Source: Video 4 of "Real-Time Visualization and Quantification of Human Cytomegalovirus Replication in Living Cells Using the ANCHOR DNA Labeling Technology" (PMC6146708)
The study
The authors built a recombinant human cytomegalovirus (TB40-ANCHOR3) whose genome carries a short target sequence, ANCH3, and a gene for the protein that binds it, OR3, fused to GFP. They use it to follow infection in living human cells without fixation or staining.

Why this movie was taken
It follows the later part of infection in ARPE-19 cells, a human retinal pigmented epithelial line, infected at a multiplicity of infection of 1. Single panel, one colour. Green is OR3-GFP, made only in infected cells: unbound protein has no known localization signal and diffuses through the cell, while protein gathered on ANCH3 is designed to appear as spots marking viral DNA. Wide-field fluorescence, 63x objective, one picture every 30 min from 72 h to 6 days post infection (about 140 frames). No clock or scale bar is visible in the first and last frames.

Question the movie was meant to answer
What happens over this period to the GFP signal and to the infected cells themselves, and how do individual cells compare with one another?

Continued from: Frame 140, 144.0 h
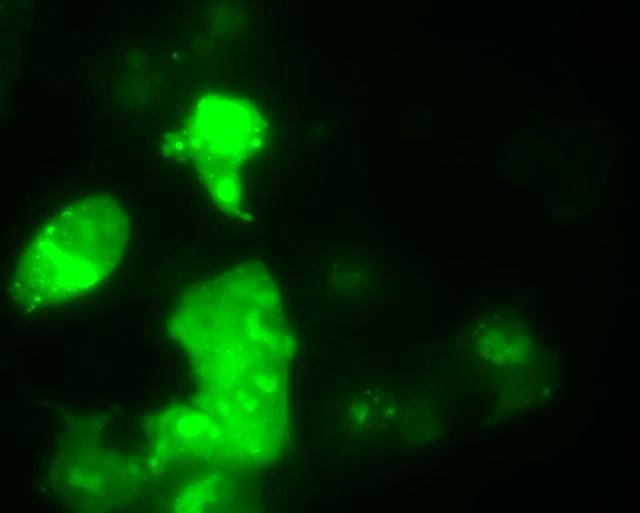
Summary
HCMV copies its DNA in nuclear replication compartments. OR3-GFP reports this by gathering on ANCH3 genomes, while unbound protein fills the cytoplasm and reflects viral gene expression. At 72 h, cells ranged from broad compartments to small foci or diffuse reporter. Infected cells kept crawling, contracting and re-spreading; the brightest one abruptly dimmed and broadened at 80.3 h, probably by fusion. Some dim cells caught up. In the dim pair, one cell's faint focus began growing between 84 and 89 h and ended several times larger and brighter, while its neighbour's focus stayed unchanged to about 106 h, a useful control against focus shifts. A very dim cell rounded, probably re-spread near 101 h, and from about 115 h its region brightened about sixfold and gained several bright bodies. The uppermost cell's compartment was saturated by 144 h and the left cell's greatly outshone its cytoplasm by 107 h, though thickness contributes. One new producer emerged at about 101 h. Losses came singly: one cell at 112–115 h, probable deaths at about 120 and 123 h, and an uncertain one near 125 h. Several loaded cells retained reporter at six days.

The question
The movie answers partly. OR3-GFP rises and concentrates in compartments in some cells, stalls in others, and fades when cells die. The infected cells reshape and move; some round, bleb and lose reporter within about an hour (119.7–121.2 h and 122.8–124.3 h), while others persist. Timing is therefore clearly unsynchronised, in reporter appearance, compartment growth and survival. Genome numbers and replication rates are not settled: saturation, wide-field blur, nuclear rotation and changing thickness prevent reading brightness as genome number. Infection times, genome doses and virus release are not visible, and the few cells cannot give survival rates.

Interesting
First, death does not simply follow visible viral DNA load: two upper-right cells with compartments are lost, the broad, flat cell without a resolved focus fragments at 123.3 h, and the compartment-rich left cell survives. In the authors' fibroblast movie, too, a cell with only fine foci fragments before its heavily loaded neighbour. Fibroblast infections end in caspase-independent fragmentation that a viral protein, vMIA, delays (PMC2528007); differences in such blocking, or hidden viral DNA, could explain the spread. Confidence in the contrast is high, in the cause low. Caspase and membrane-integrity dyes, caspase or serine-protease inhibitors, and many tracked cells would test it.

Second, the brightest cell may form a syncytium: its reporter dims and spreads at 80.3 h, and several clusters, some in nucleus-like ovals, lie in one mass by 144 h. The late brightening is not just sharing, because the lobe gains signal from 115 to 130 h without its neighbour dimming. Confidence is moderate to low: a seam from 135.7 h also fits overlapping cells, and syncytia are rare and small with one common TB40 clone (PMC12455921). Membrane and nuclear labels, photobleaching across the seam, and antibodies blocking glycoprotein B would test fusion.

Third, cytoplasmic puncta multiply in the left and uppermost cells, and the latter gathers a dense body in its stalk. These could be reporter aggregates, autophagic vesicles or escaped viral DNA; confidence in any identity is low. DNA FISH, capsid staining, lysosome markers and a virus lacking ANCH3 would separate these.

